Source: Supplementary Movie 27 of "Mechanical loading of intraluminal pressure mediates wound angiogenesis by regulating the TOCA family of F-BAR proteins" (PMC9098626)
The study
The authors cut blood vessels in living zebrafish, film the repair, and test how blood flow and the pressure inside vessels relate to the behaviour of endothelial cells (the cells lining vessels).

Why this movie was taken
To follow Toca1, a membrane-binding F-BAR protein that regulates actin, in the two stumps of a cut arterial intersegmental vessel. The fish is a Tg(fli1a:EGFP-toca1);(fli1a:lifeact-mCherry) larva, 3 days old, anaesthetised; the middle of one vessel was laser-ablated. Both markers are expressed in endothelial cells. Left panel: EGFP-Toca1 (green). Middle: Lifeact-mCherry, marking actin filaments (red). Right: merge. Confocal z-projections, lateral view, anterior to the left, every 15 min; the printed clock runs from 0 to about 9 h 30 min. Arterial intersegmental vessels are fed from the dorsal aorta, so the stump joined to it is upstream; the lower stump is probably that one, but the frames are unlabelled. Scale bar probably 10 µm (from the matching figure).

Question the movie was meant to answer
Where and when do EGFP-Toca1 and actin filaments appear in the two stumps during repair, and do the stumps differ?

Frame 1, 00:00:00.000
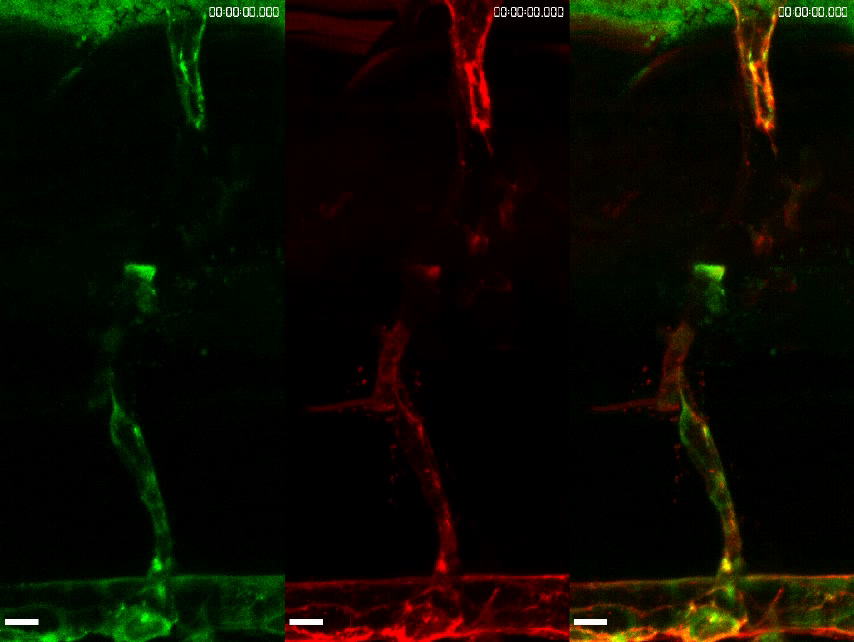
An intersegmental vessel is a narrow tube of endothelial cells that, when arterial, carries blood from the dorsal aorta up between the muscle blocks to the dorsal longitudinal vessel. Here the laser has destroyed its middle, leaving two stumps. The lower stump still joins a large axial vessel, presumably the aorta, so blood pressure should load its blind end, while the upper stump is cut off from that direct supply. To reconnect, endothelial cells must extend and migrate across the gap. In other cells, Toca1 binds curved membrane and works with Cdc42 and N-WASP, an activator of Arp2/3-driven branched actin (PMC4919469), so the movie asks whether it gathers with actin at either advancing front.

Neither stump has bridged the wound yet. The upper stump has strong Lifeact along its walls and blunt end, overlapping with EGFP-Toca1, and a fine actin-containing process already points into the gap. The lower stump is slender, with weaker, patchy Lifeact, and EGFP-Toca1 follows its walls to a tapered point about 35 µm short of the bright fragment in the gap. A dim Lifeact column with little Toca1 and a horizontal arm continues beyond that point, and may be another cell rather than the stump's end. The difference between stumps could reflect laser damage or uneven transgene expression as much as flow. The bright fragment is probably a damaged-cell remnant or laser-scarred tissue, since another cut vessel in this study (Supplementary Movie 25) has a similar fixed cap, so its signal should not be read as Toca1 recruitment.

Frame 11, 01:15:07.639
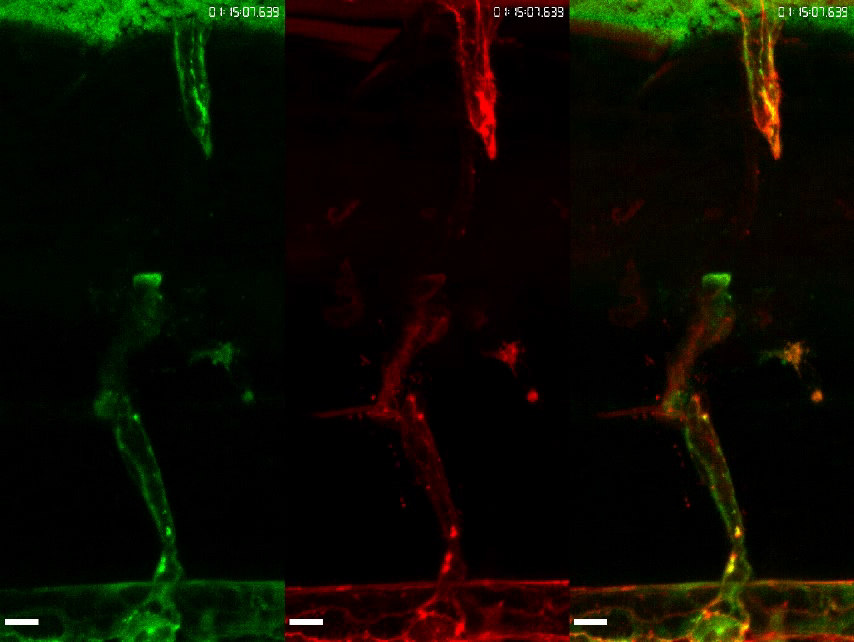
The two stumps are diverging: the upper one is organising an advancing front, while the lower one is rounding into a wider, blunt tube. In the upper stump, endothelial cells have filled in behind the fine process seen at the start, turning the blunt end into a Lifeact-dense cone whose body moves about 5 µm into the gap. The tip itself reaches furthest around 0:45 and then draws back about 4 µm, leaving no net gain over the original fine process, so this is mainly actin build-up and reshaping. EGFP-Toca1 runs down the walls into the cone, compatible with a role in branched actin assembly there, though not proof of recruitment.

The lower stump has lost its slender end and not advanced. Its Toca1-marked walls now bow apart around a probable lumen, with puncta shared with Lifeact near its end and narrow base. Blood pressure could be distending it, but flow is not visible.

The bright fragment stays fixed in the tissue, supporting a remnant or scar. A branched, doubly labelled cell arriving beside the wound may be a macrophage carrying endothelial debris.

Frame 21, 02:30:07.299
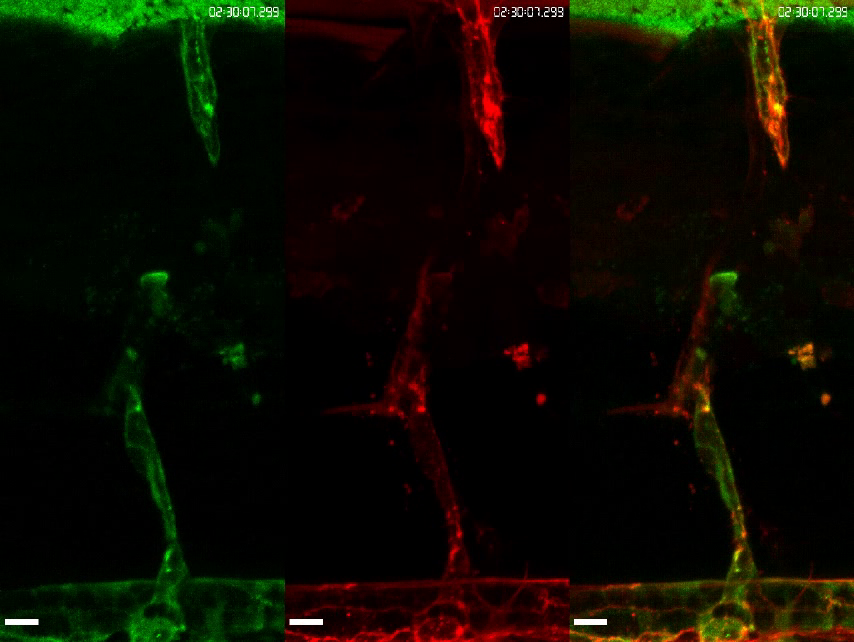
Both stumps are remodelling actin faster than they are gaining ground. The upper stump's cone creeps only a few micrometres into the gap, putting out short Lifeact spikes that come and go, probably filopodia probing for a path. Its actin stays dense, and EGFP-Toca1 outlines the tip with a bright focus further back, so Toca1 is not confined to the leading edge.

The lower stump changes shape more. Its blunt end is drawn into a tapered tip that reaches slightly upward, with Toca1 and Lifeact puncta gathering there, while its lower half narrows. The earlier widening therefore did not persist. Endothelial cells may be starting to protrude against the load, though partial deflation fits too.

Beyond this tip, a dim Lifeact column becomes narrower and more fibrous, and a very faint strand intermittently spans the gap. These could be remnants or another cell, perhaps lymphatic, so they are not evidence of reconnection. Dim, shape-changing cells pass through the gap, plausibly macrophages clearing debris.

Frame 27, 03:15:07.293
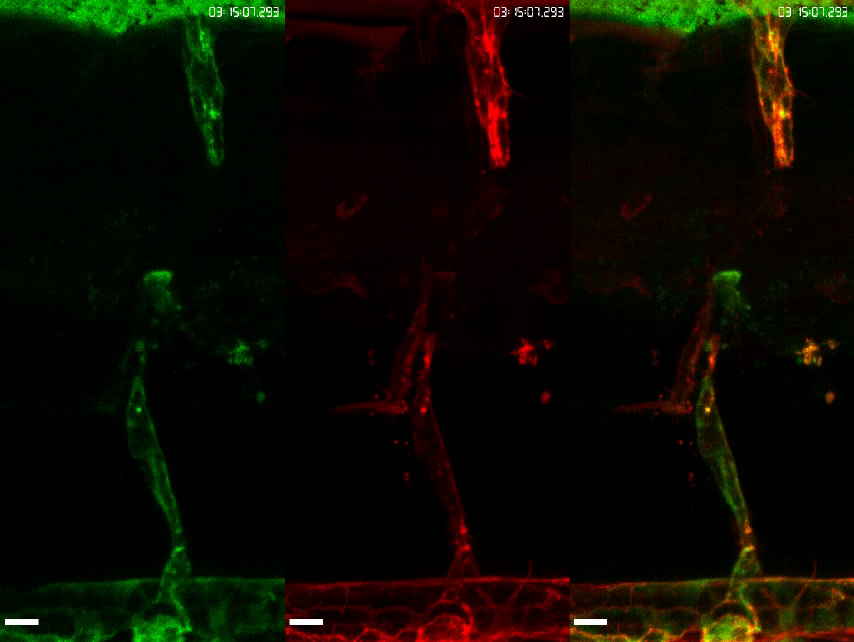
The lower stump has switched from reshaping to advancing: its endothelial cells push a narrow, actin-rich process about 14 µm into the gap. Nearly all of this gain, about 11 µm, comes in the single interval from 2:45 to 3:00, when the process emerges alongside the dim column; by 3:15 it brightens but reaches only about 1 µm further. Such a burst favours active protrusion over the partial deflation considered earlier. EGFP-Toca1 appears there as sparse puncta, some overlapping Lifeact, while more continuous Toca1 outlines the wider tube behind. The lumen probably ends behind this process, so the narrow front may be less exposed to blood pressure, though neither flow nor pressure is visible. One Toca1 spot on this path predates the extension and could be debris.

The upper stump shows no net advance. Its pointed tip has become blunt and packed with Lifeact, with Toca1 along its edges and in a focus close behind the tip from about 3:00. The tube behind this front widens by roughly 1 µm, so its cells are reorganising without net migration.

The dim column stays beside the new process, supporting a separate structure. A faint cell shifts toward the upper stump, plausibly a passing macrophage; the stumps remain unconnected.

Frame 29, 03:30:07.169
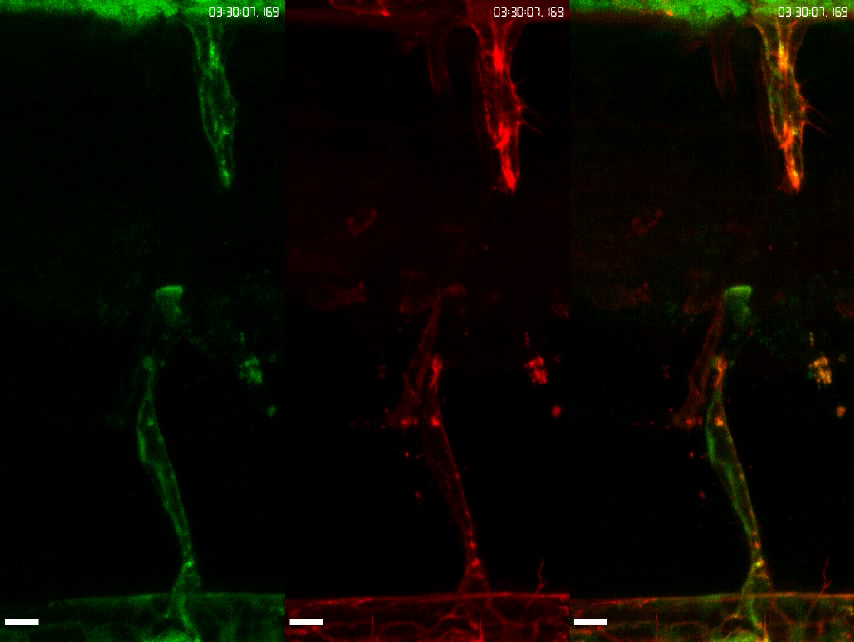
The lower stump is consolidating its new process rather than lengthening it. The whole field drifted this interval, and measured against the bright fragment the process tip has held position or pulled back by about 2 µm. Toca1-lined walls, which previously closed behind a few puncta, now run almost continuously up into the process, alongside Lifeact concentrated near its tip. Endothelial membrane and cell body are probably following the initial protrusion, and the lumen may be too, although it cannot be resolved there.

The upper stump does the reverse. Its blunt end narrows again and gains about 2–3 µm, with Lifeact packed into the tip. The Toca1 focus already near this tip is now the brightest in the stump, having been matched or outshone by foci further back before. That fits Toca1 supporting actin assembly at a front, but it cannot show which came first. Several thin Lifeact spikes, probably filopodia, also project from its flank, so probing is not confined to the tip.

The dim column's horizontal arm drops out of view with the specimen shift, so its loss should not be read as retraction. The stumps remain unconnected.

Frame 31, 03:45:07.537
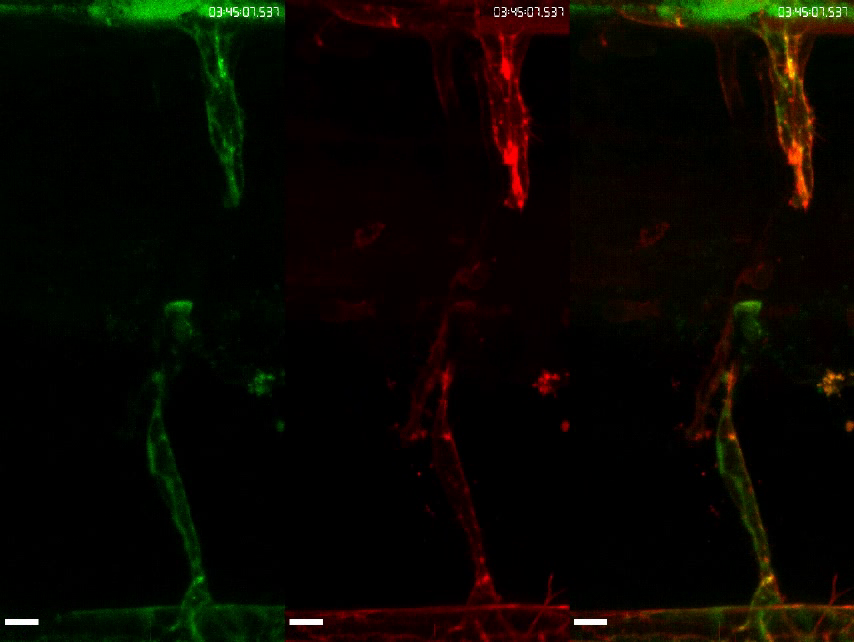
Both stumps are reshaping their fronts, with little net advance. After allowing for tissue drift, the upper stump's tip gains only about 1 µm. Its endothelial cells draw the Lifeact-dense front into a longer, narrower shaft ending in a small frayed foot, and some flank spikes have shortened. EGFP-Toca1 still lines the shaft, but the focus near the tip, visible since about 3:00, has dimmed by about a third while Toca1 across the stump and Lifeact at the tip have hardly changed. Toca1 enrichment at this tip is therefore not fixed, which suggests that it comes and goes with local membrane or actin remodelling and is not needed continuously to keep the actin in place.

The lower stump's process roughly holds position. Its looped Lifeact outline has collapsed into a narrow streak, so any lumen extending into it probably did not persist.

A faint Lifeact-positive cell body without clear Toca1 now sits above the bright fragment, against the tip of the dim column, and a faint strand runs on toward the upper stump. A similar faint cell crossed this same stretch between 2:45 and 3:15, so it is more likely a motile cell than debris or part of the column; a connection between the stumps remains unproven.

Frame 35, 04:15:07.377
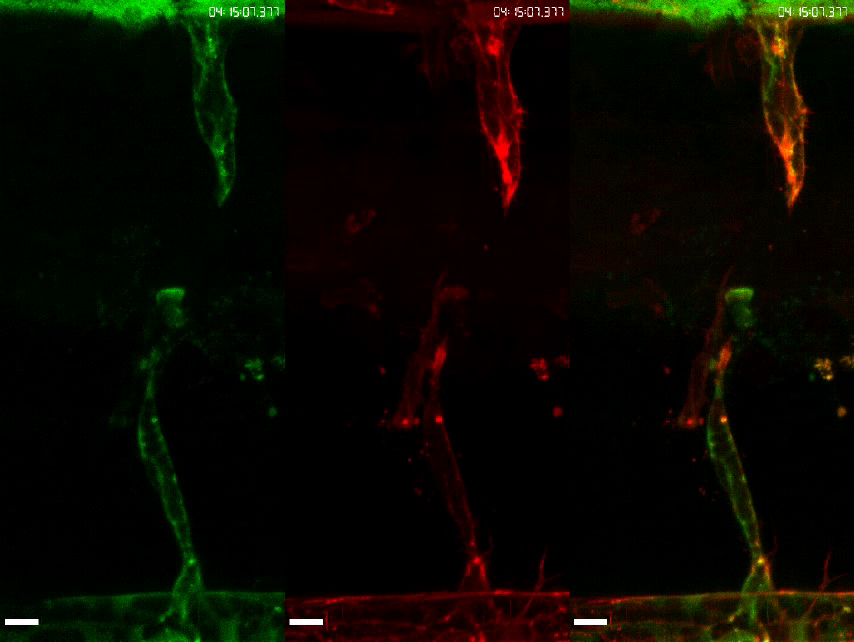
Both stumps are now edging into the gap. Measured against the bright fragment, the upper tip gains about 3–4 µm, at least half of it by 4:00. Its frayed foot, with a few short spikes at 4:00, gives way to a single tapered point, so the endothelial cells have probably focused protrusion along one axis. Lifeact fills this cone and EGFP-Toca1 extends into it with a focus further back, fitting a supporting role in actin remodelling without showing which leads. Behind the front, the upper tube widens by about another 1 µm, to 12–13 µm against about 9 µm just after the cut, and its interior darkens between marked walls, as if a lumen were opening or filling.

The lower stump's process gains about 4 µm, then gathers Lifeact into a thicker, brighter streak at its end. The brightest Toca1 spot lies beside this streak rather than on it; it is the near-stationary spot that predated the process, while Toca1 still outlines the wider tube behind. Strong actin assembly here apparently does not require matching Toca1 enrichment.

The faint cell body above the fragment has moved up near the upper stump by 4:00 and is gone by 4:15, leaving the column's tapered tip, so it was a motile cell passing by rather than a fixed part of that column. The stumps remain unconnected.

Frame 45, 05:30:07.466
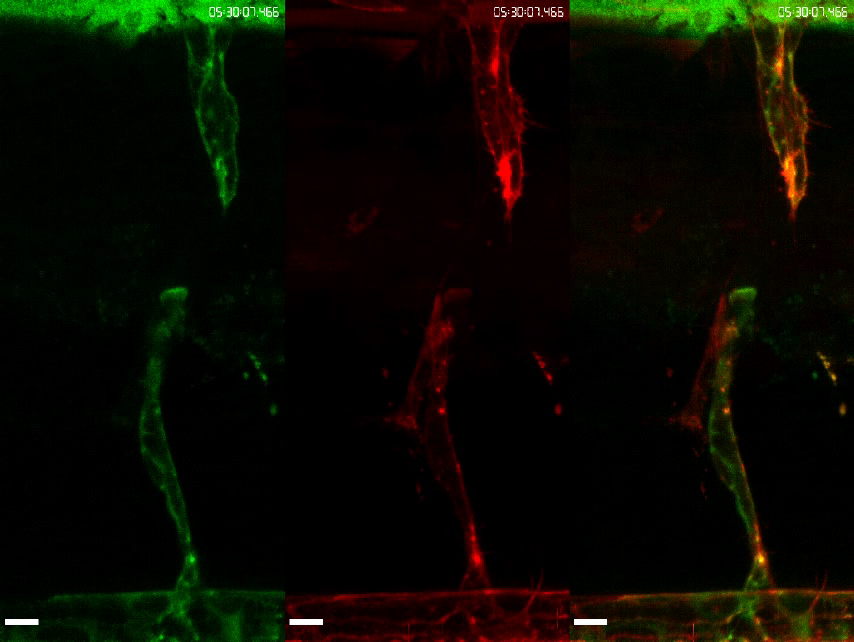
The lower stump is turning its thin process into a broader, blunt front, as if the cell body and perhaps the lumen were catching up with the first protrusion. Its Lifeact streak breaks into puncta from about 4:45, while EGFP-Toca1 fills a wider column that now reaches the underside of the bright fragment, a gain of roughly 5 µm. Toca1 spreads over this widened front rather than concentrating on the actin puncta, which suggests general membrane association more than recruitment to one leading tip. Pressure from behind could be widening it, but no open lumen is resolved there, and the tube narrows nearer its base.

The upper stump keeps probing, gaining at most about 3 µm. Its tip blunts and draws back about 1 µm at 4:30, and there Toca1 rises at the very end until it matches the signal just behind. From about 5:00 a fine, Toca1-poor Lifeact spike reaches into the gap, with filopodia also along the flank. By 5:30 Lifeact has condensed just behind the tip into a dense mass and Toca1 overlaps it, so the strongest shared signal sits behind the protrusion. The tube further back stays wide, with its walls spreading apart nearer the tip as well.

The dim column stays separate, and the stumps remain unconnected.

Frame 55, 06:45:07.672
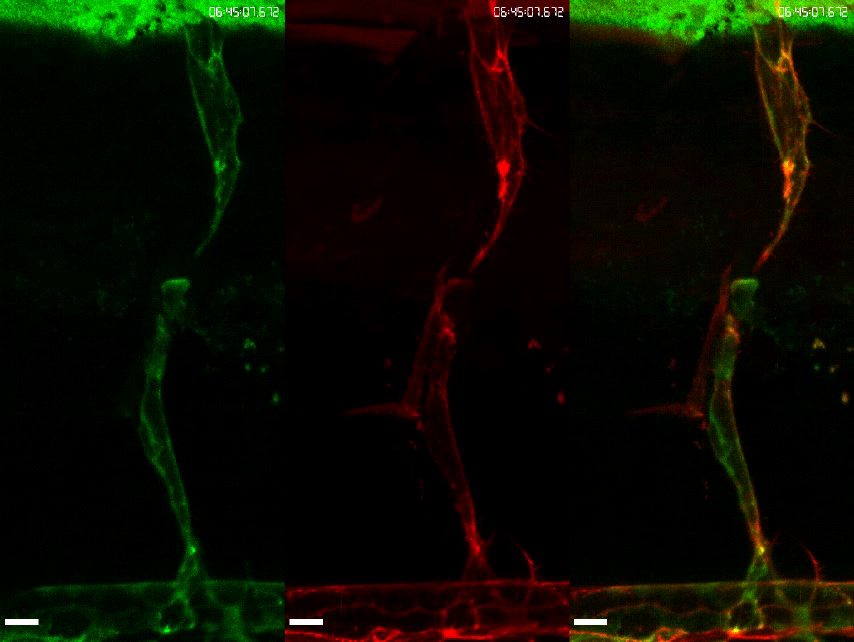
The upper stump has switched from probing in place to sustained elongation. Its endothelial cells push a tapered process about 17 µm into the gap, bending toward the lower stump. Extension begins straight after 5:30 and runs at roughly 3–6 µm per 15 minutes, slowing only between 6:15 and 6:30. The front has already gained about 6 µm as a short frayed tip at 6:00, becomes a small actin-rich foot by 6:15, and reaches beside the bright fragment at 6:45. The dense Lifeact mass stays behind and halves in area as the process grows. Actin is probably being redistributed or disassembled there, although Lifeact in the uncut aorta also dims by about a quarter. EGFP-Toca1 follows along the shaft, with a small spot at the foot at 6:15, but by 6:45 Lifeact outreaches it at the tip. Toca1 may support the extending membrane without staying concentrated at the leading point.

The lower stump's front makes no clear net advance; its shared Lifeact–Toca1 puncta cluster near the end. Higher load could restrain it, but pressure is not visible.

The dim column, without clear Toca1, sends a finer strand upward beside the upper stump, favouring a living, possibly lymphatic cell over a remnant. Its horizontal arm is visible again, but it lies where it was before the 3:30 shift and returns as the tissue drifts back, so this is not outgrowth. The stumps are still not visibly joined.

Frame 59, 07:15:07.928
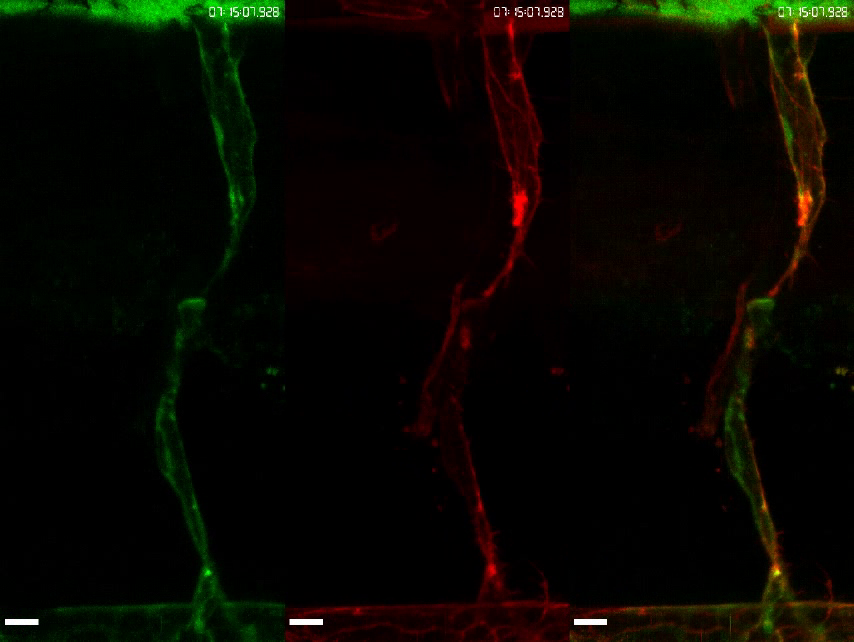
The upper stump has shifted from rapid extension to consolidation: its endothelial process gains only about 3 µm relative to the bright fragment. The tip forms a small Lifeact-positive foot at 7:00, then tapers against the fragment's upper edge by 7:15, with short filopodia along the shaft. The dense Lifeact mass now thickens slightly and sits about 3 µm nearer the gap, so its earlier shrinkage has stopped; contractile actin may be bringing the cell body forward. EGFP-Toca1 lines the walls around that mass but thins along the shaft and is scarce at the tip, again favouring a role behind the leading point.

In the lower stump, shared Lifeact–Toca1 puncta condense into a short streak and edge perhaps 1–2 µm closer, while Toca1 behind them dims and the front narrows, arguing against steady inflation by pressure.

The dim column's horizontal arm disappears as the specimen lurches again, exactly as at 3:30, so it has probably left the imaged depth rather than retracted. Roughly 10 µm, occupied by the fragment, still separates the two actin fronts; a join is not shown.

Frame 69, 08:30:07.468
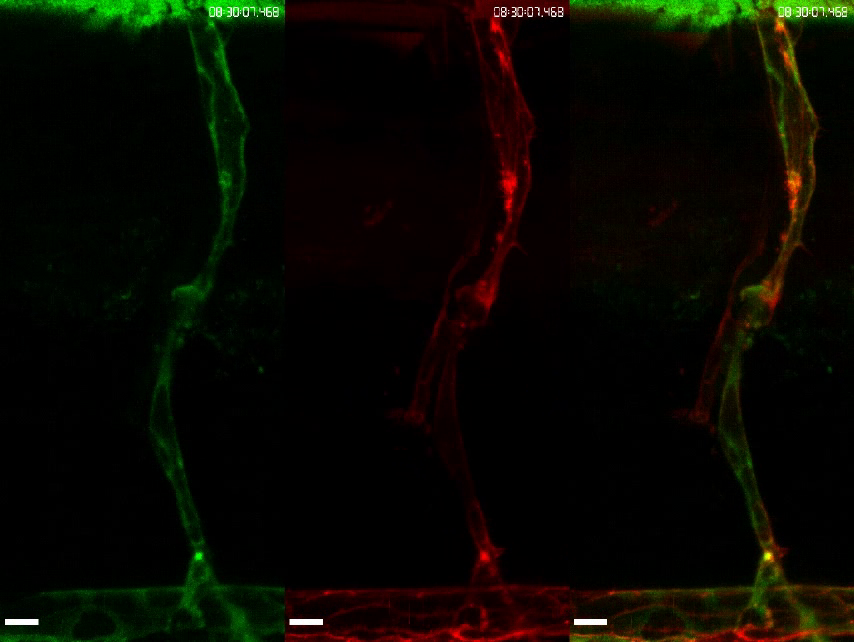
The upper stump's endothelial cells have turned their thin process into a thicker front that comes up against the fragment and probably meets the lower stump there. After pulling back 1–2 µm at 7:30, the tip forms a small forked foot by 7:45, touches the fragment's side around 8:00, then broadens and packs with Lifeact, advancing roughly 8–9 µm in all. EGFP-Toca1, scarce at this tip before, now runs down the shaft and into the foot, so it joins the front as the process matures, without outshining actin there. The dense Lifeact mass behind frays at its edge nearest the gap and trails puncta, but persists.

Lifeact also rises more than twofold beneath the fragment by 7:45, before the upper foot is seen to touch it, so some of this actin may belong to the lower stump's front, whose own streak disperses at the same time. By 8:30 Lifeact encircles a dark, rounded space about 10 µm across beneath the fragment's bright cap. This could be cells wrapping the fragment, a membrane pocket or a local lumen.

Below the ring, the lower stump's Toca1-marked walls and puncta persist without further obvious advance. The fronts now appear to abut, but neither a junction nor a continuous lumen is shown.

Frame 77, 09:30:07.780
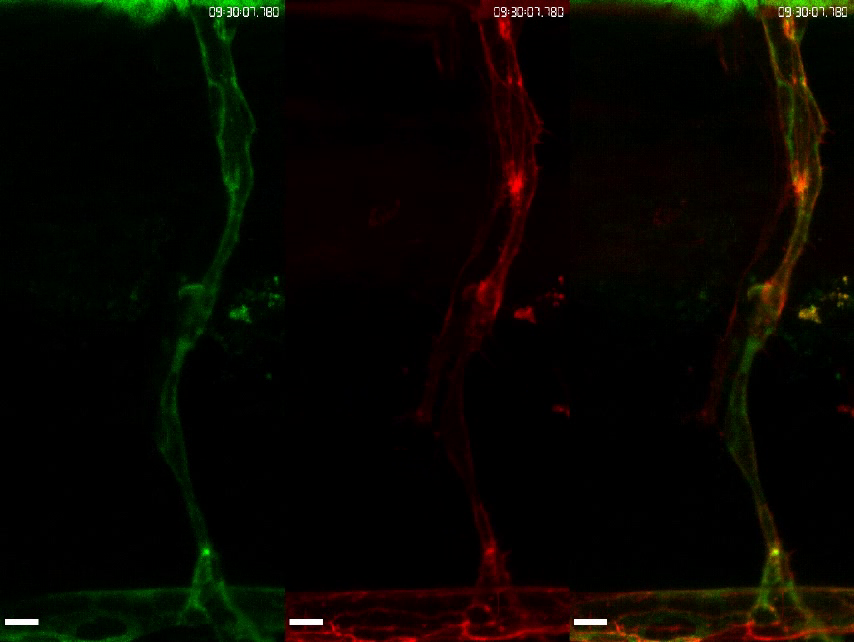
The endothelial cells of the two stumps now appear to form one continuous cord past the wound. The upper stump's Lifeact-rich foot fills the top of the encircled dark space by 8:45, then after 9:00 spreads into its lower part and about 3 µm further down. That favours cells closing around the fragment or a transient pocket over a stable lumen. EGFP-Toca1 runs from the upper shaft through this zone into the lower tube, but no junction or open lumen is resolved.

Behind the front, the frayed actin mass compacts into a Lifeact wedge overlapping Toca1. Both markers line the shaft as parallel walls, perhaps an early tube. The lower stump stays Toca1-outlined with less Lifeact than the upper one and hardly advances; both markers have dimmed in the uncut aorta too, so its low late Lifeact need not mean actin loss. The upper, probably downstream, stump did most of the late bridging, with Toca1 along its actin-rich front and shaft rather than only at the tip.

The dim column thickens upward alongside the upper stump, along a path where a faint strand already ran, plausibly a lymphatic sprout. A doubly labelled cell arriving near the wound from 9:15 is probably a debris-laden macrophage.

